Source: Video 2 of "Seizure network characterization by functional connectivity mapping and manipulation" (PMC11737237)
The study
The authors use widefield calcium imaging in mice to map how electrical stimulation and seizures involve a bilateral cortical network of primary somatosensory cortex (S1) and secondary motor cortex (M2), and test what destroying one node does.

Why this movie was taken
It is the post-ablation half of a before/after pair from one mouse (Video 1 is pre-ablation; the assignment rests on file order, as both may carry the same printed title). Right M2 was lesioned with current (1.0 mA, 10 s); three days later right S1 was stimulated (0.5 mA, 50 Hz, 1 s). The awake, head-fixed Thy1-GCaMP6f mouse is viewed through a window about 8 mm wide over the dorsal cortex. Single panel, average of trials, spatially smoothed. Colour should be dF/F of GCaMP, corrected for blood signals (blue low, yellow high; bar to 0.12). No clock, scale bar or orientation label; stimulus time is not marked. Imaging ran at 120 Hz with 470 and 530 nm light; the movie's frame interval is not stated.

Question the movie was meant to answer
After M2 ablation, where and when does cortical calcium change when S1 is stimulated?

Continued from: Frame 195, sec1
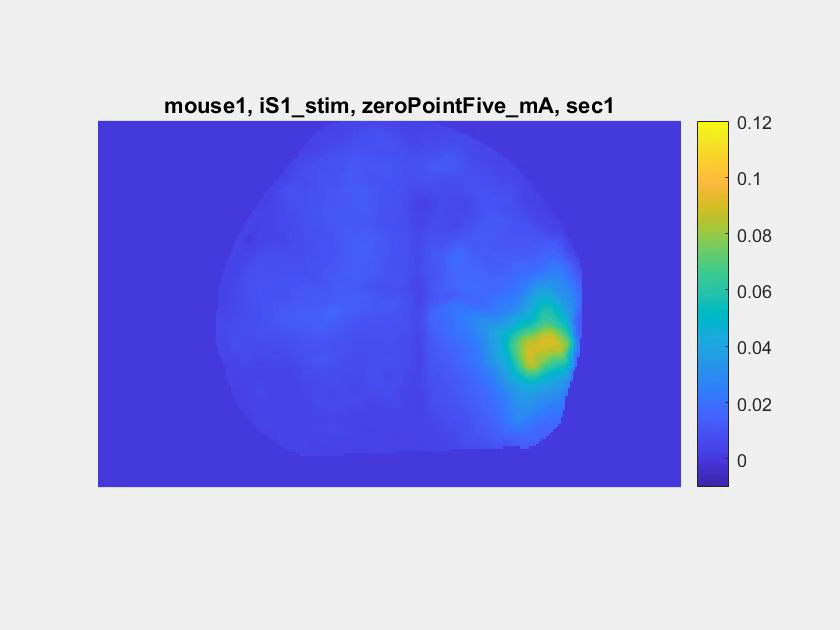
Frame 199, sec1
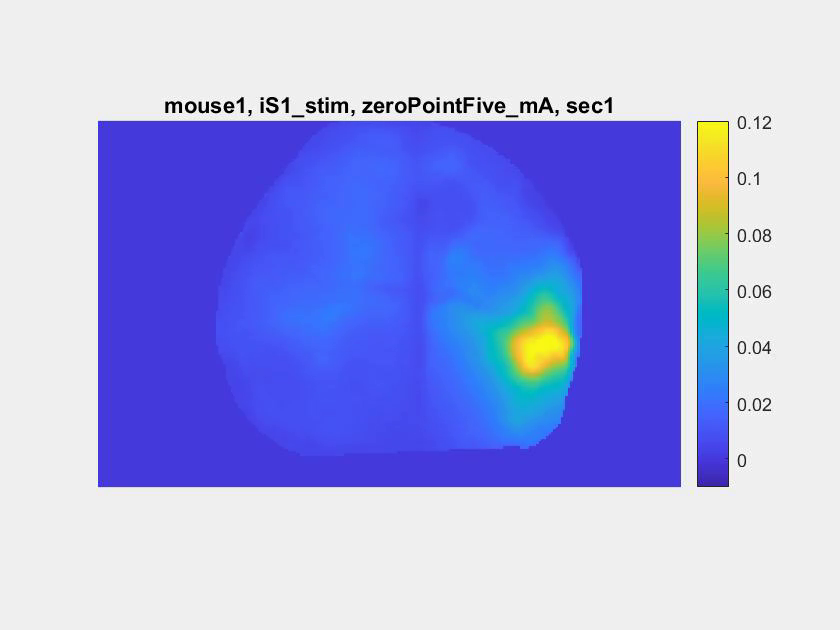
Pyramidal cells around the presumed right S1 electrode keep accumulating calcium. GCaMP dF/F at the core rises steadily from about 0.09 to roughly 0.12, the top of the display range, so a later plateau could be a display limit rather than inhibition or fatigue. The flanks brighten without the peak moving, still fitting local recruitment around a driven site.

The presumed M2 lesion now stands out as a round, crisp-bordered area just above zero while cortex on several sides of it rises. My suggestion that its margins were filling in looks overstated: few responsive cells probably remain there.

Beyond it, the medial patch behind the lesion strengthens alongside a rough mirror partner across the midline. The opposite mid-level patch also reaches about 0.02, lying near the mirror position of the S1 focus but somewhat more medial and anterior. Such pairing suits callosal relay bypassing right M2, though shared subcortical input remains possible. The crossed response is still only about a sixth of the core's.

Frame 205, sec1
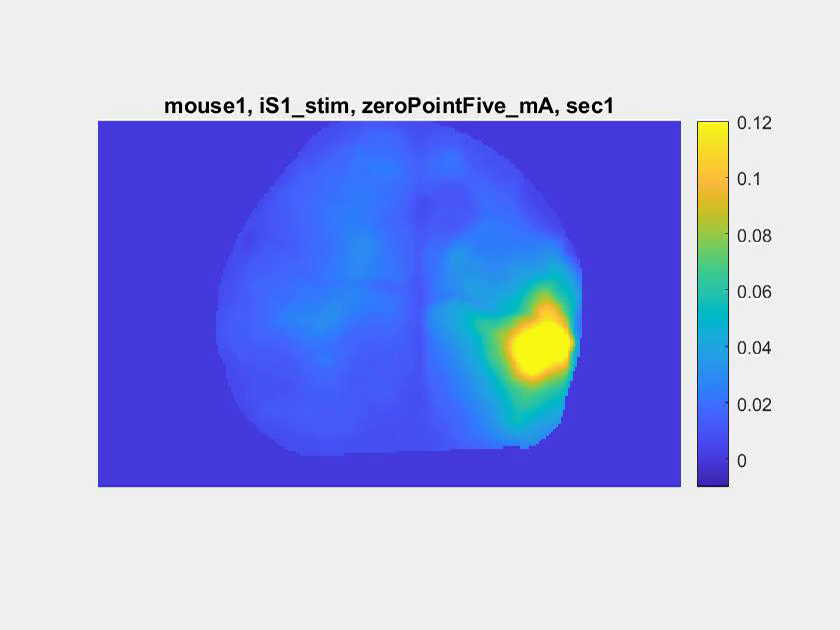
Pyramidal cells around the presumed right S1 electrode stay strongly driven, and the responding territory still widens, though more slowly. The core where GCaMP dF/F exceeds the 0.12 display limit enlarges from about 0.2 to 1 mm², by smaller steps each frame. Influx may be nearing balance with calcium clearance, or inhibition may be limiting recruitment, but the core's true peak is now hidden. A lobe just ahead of it climbs from about 0.06 to 0.08 or more, and an arm reaches toward the midline. This uneven outline suggests horizontal connections favour certain neighbours, since scattered light alone should spread more evenly.

The presumed M2 lesion gains little and remains the dimmest part of its neighbourhood, while cortex ahead of and behind it reaches about 0.02 to 0.03. Opposite anteromedial cortex, probably including left M2, and the mid-level patch rise to similar levels. Crossed activity therefore still grows without right M2, plausibly through surviving callosal axons, but no strong mirror S1 focus forms.

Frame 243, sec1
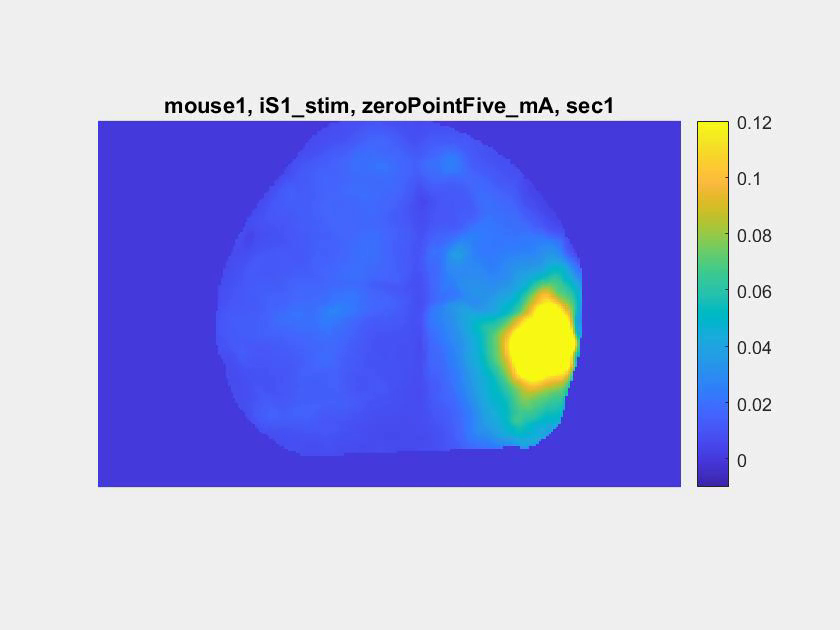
Pyramidal cells around the presumed right S1 electrode reach a plateau while the distant responses begin to fade. The core above 0.12 roughly doubles to about 1.8 mm², expanding forward over the lobe ahead of it, then holds nearly the same outline. Since its flanks also stop widening, calcium influx and clearance are probably near balance around it, although the peak itself stays hidden.

The opposite hemisphere peaks early in this interval at about 0.02–0.03, then slips to 0.015–0.024 while the core is still expanding, leaving a faint mid-level patch. The arm toward the midline in the stimulated hemisphere weakens too. Direct electrical drive could sustain the core while relayed synapses depress at 50 Hz or recruit inhibition. In mouse visual cortex, activity likewise withdrew toward the electrode after an initial spread at most train rates above 10 Hz, over several seconds (PMC11002944).

The presumed M2 lesion stays dim at about 0.011, while small spots ahead of and behind it outlast their fading surroundings, perhaps marking surviving S1 targets. In the same mouse's pre-ablation movie, crossed activity is stronger at its peak but fades even faster. The early fading is therefore not itself a result of M2 loss.

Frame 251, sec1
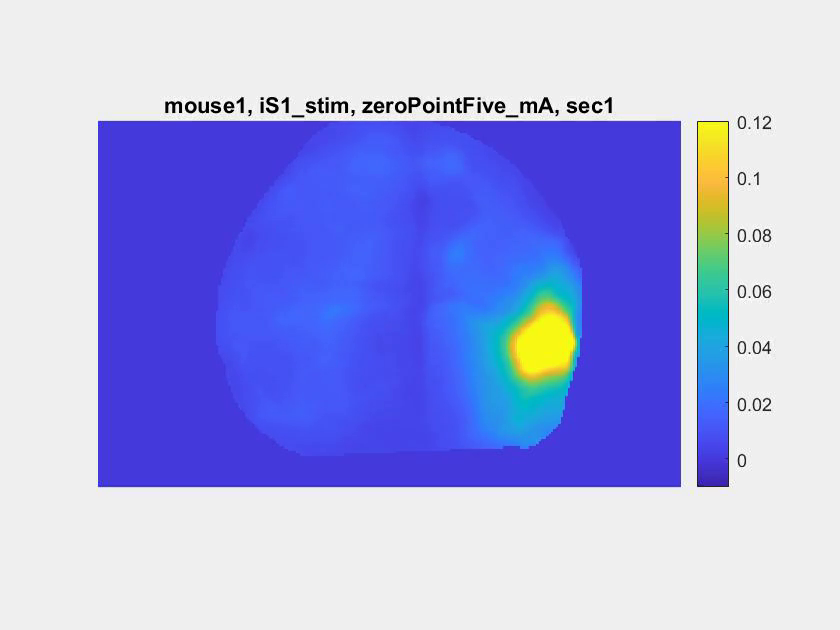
Pyramidal cells around the presumed right S1 electrode are now losing calcium faster than they gain it, probably because the stimulus train has ended. The territory with GCaMP dF/F above 0.12 holds at first, then contracts steadily from its forward, medial and posterior edges, and the flanks fall by about a third. The core hardly moves, and a nearly proportional decay would shrink its outline this way without cells at the edge stopping first.

The drop begins about 60 frames after the response began. Imaging at 120 Hz with two alternating colours would give 60 frames per second, so this is about 1 s, the length of the train. The pre-ablation movie drops abruptly at nearly the same frame despite its different course until then, which favours a shared stimulus end over fatigue or inhibition. No new territory is recruited, which argues against a spreading seizure so far, although the core's peak stays hidden.

The opposite hemisphere sinks to about 0.01–0.02, with only a trace of its mid-level patch. The spots ahead of and behind the presumed M2 lesion fade too, so their persistence was only a delay. The lesion looks less distinct because its neighbours fall, not because it recovers.

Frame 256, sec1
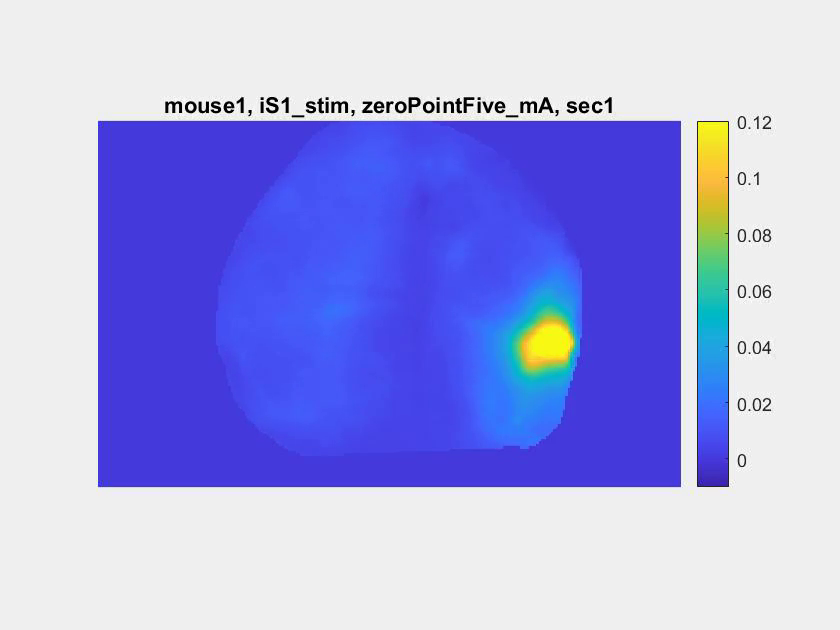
Pyramidal cells around the presumed right S1 electrode keep losing calcium steadily, with no late rebound or second focus to suggest an afterdischarge. The territory with GCaMP dF/F above 0.12 shrinks to less than half its area, retreating from its anterior, posterior and medial edges. What remains sits slightly lateral, near the window edge, probably closest to the most strongly driven cells. A fading gradient explains the retreat better than moving activity.

The flanks have lost about half their signal in roughly eight frames, about 140 ms at 60 frames per second. In other Thy1-GCaMP6f mice, visual responses halve in 140 ± 70 ms (PMC4177405). The fall is therefore about as fast as the indicator allows, as expected if most drive stopped abruptly when the train ended.

The opposite hemisphere barely changes, near 0.01, while the focus falls. This residue resembles the earlier fluctuations in size, so much of it may be shared or background signal rather than continuing callosal drive. The small patch behind the presumed M2 lesion nearly disappears, as expected if its S1 input has stopped.

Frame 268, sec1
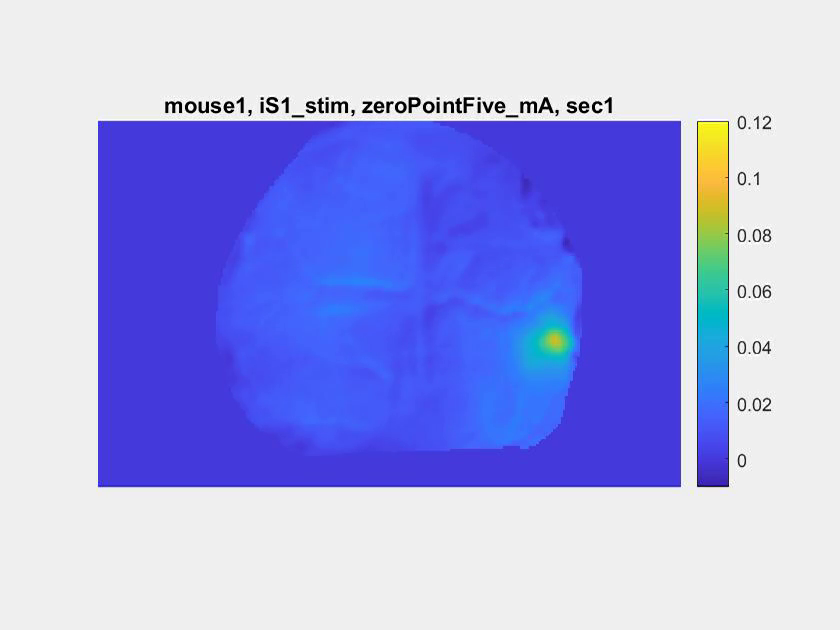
Pyramidal cells around the presumed right S1 electrode keep clearing calcium, and the core's peak is measurable again: GCaMP dF/F drops below 0.12 partway through and ends near 0.09. The last bright spot is small and lies about 0.3 mm lateral to the centre of the response at onset, perhaps marking the tissue nearest the electrode. It falls in smaller steps toward the end, as expected when calcium removal and GCaMP unbinding outlast most of the drive. The activity shows no rebound or advancing front, so a self-sustaining seizure looks still less likely.

The opposite hemisphere rises slightly, to about 0.01–0.02, while its supposed source weakens, so renewed callosal drive is a poor explanation. The thin lines return in both hemispheres, along the same courses as in the rise before the stimulus, and small below-zero spots reappear along the anterolateral window edge of the stimulated side. A recurring brain shift, perhaps from the mouse moving, or a blood change therefore probably produces much of this rise, although movement could also add real activity. The mid-level patch now lies beside one such line, so its brightening is not reliable evidence of crossed activity, and the lesion's faint new outlines do not show recovery.

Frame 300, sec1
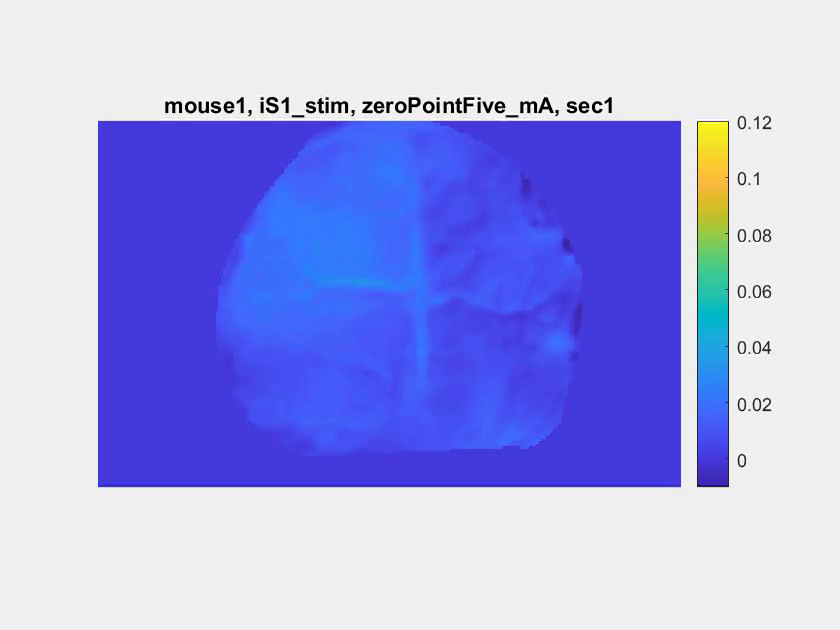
Pyramidal cells around the presumed right S1 electrode have nearly finished clearing their evoked calcium. GCaMP dF/F at the fixed spot falls from about 0.09 to 0.02, quickly at first and then more slowly. This roughly exponential tail fits calcium pumping and GCaMP unbinding once drive has stopped. The posterolateral flank brightens briefly to about 0.02, then fades, and no afterdischarge or spreading front appears, so this response looks like a driven one, not a self-sustaining seizure.

The opposite anterior half climbs to about 0.02–0.025, then partly subsides, keeping a broad anterolateral area raised, while most stimulated cortex stays lower. The same lopsided map, with the same thin lines, bright midline and edge dips, appeared before any stimulus, at roughly half this strength. Neither late callosal drive nor post-stimulus inhibition is therefore needed to explain it. The lines rise and fall in step with the broad signal, so a recurring brain shift or imperfect blood correction is the likeliest main source, perhaps with movement-related activity added.

Any real after-effect of the train would be hard to see beneath this signal.

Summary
Thy1-GCaMP6f reports calcium entering mainly excitatory cortical neurons when they spike. Local and callosal axons pass activity between areas. The printed label never changes and probably names the 1 s train. The response lasts about 60 frames from onset to decline, so frames are probably 1/60 s apart.

Early on, both hemispheres fluctuate within about ±0.015 dF/F. The first broad rise carries motion-like lines and may not be neuronal. One lateral focus, presumably right S1, creeps to about 0.01, then climbs past the 0.12 display limit within about 0.2 s around a nearly fixed centre. This fits direct electrical drive plus local recruitment. Cortex behind the lesion, opposite mid-level cortex and opposite anteromedial cortex reach about 0.02–0.04, while a round anteromedial area about 1 mm wide, presumably lesioned M2, stays near 0.01. Distant responses fade while the core holds. About 1 s after onset everything evoked falls, the flanks halving in about 140 ms, as indicator decay allows (PMC4177405). A small spot about 0.3 mm lateral to the onset centre lasts longest. No second wave or travelling front suggests a self-sustaining seizure.

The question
After M2 ablation, calcium rises first and most at the presumed right S1. Weaker responses follow in same-side medial cortex, around the presumed lesion, and in opposite mid-level and anteromedial cortex, possibly including left M2. The onset frame (third above) shows the focus with almost no crossed signal; the peak frame (fourth) shows the full pattern and the dim lesion.

In the same mouse's pre-ablation movie, a right M2 spot, lying just where the dim area is here, reaches about 0.07. Presumed left M2 reaches about 0.046, against 0.023 here, and opposite mid-level cortex about 0.03 in both. Neither movie shows a strong mirror S1 focus, so its absence is not a lesion effect. The clearest loss is at right M2 itself. The lower left M2 response fits a lost relay, but the S1 focus also rose only about 40% as fast here, so weaker drive could explain it. Orientation is inferred and the focal maximum is hidden.

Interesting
1. Crossed activity fades while the focus still holds near its peak. Before ablation it fades even faster, so M2 loss is not the cause. Relayed synapses may depress or recruit inhibition at 50 Hz while direct drive continues. The order is clear, the cause uncertain. Record spikes in both S1s while varying train frequency, and image interneurons.

2. The opposite mid-level patch lies about 0.5 mm medial and 0.8 mm anterior to the focus's mirror position. Mature S1 callosal axons concentrate at the S1/S2 border (PMC7959694), so a mirror focus need not form, but a medial patch is not predicted either. S1 may reach a nonmatching sensorimotor area, or the electrode may excite fibres of passage. Confidence is low to moderate, since scale and alignment are approximate. Register to an atlas, trace axons from the site, and silence callosal terminals there.

3. Opposite anterior cortex rises again as the focus decays (last frame). The same map and lines appeared before the stimulus, so this is probably recurring brain motion or blood signal, perhaps with movement-related activity. The pre-ablation movie instead falls below -0.01 over much of the stimulated hemisphere after the train. Post-stimulus depression follows microstimulation in mouse visual cortex (PMC11002944); whether the lesion abolishes it or this signal masks it is unknown. Examine single trials, the 530 nm signal and body movement, and repeat in GFP mice.

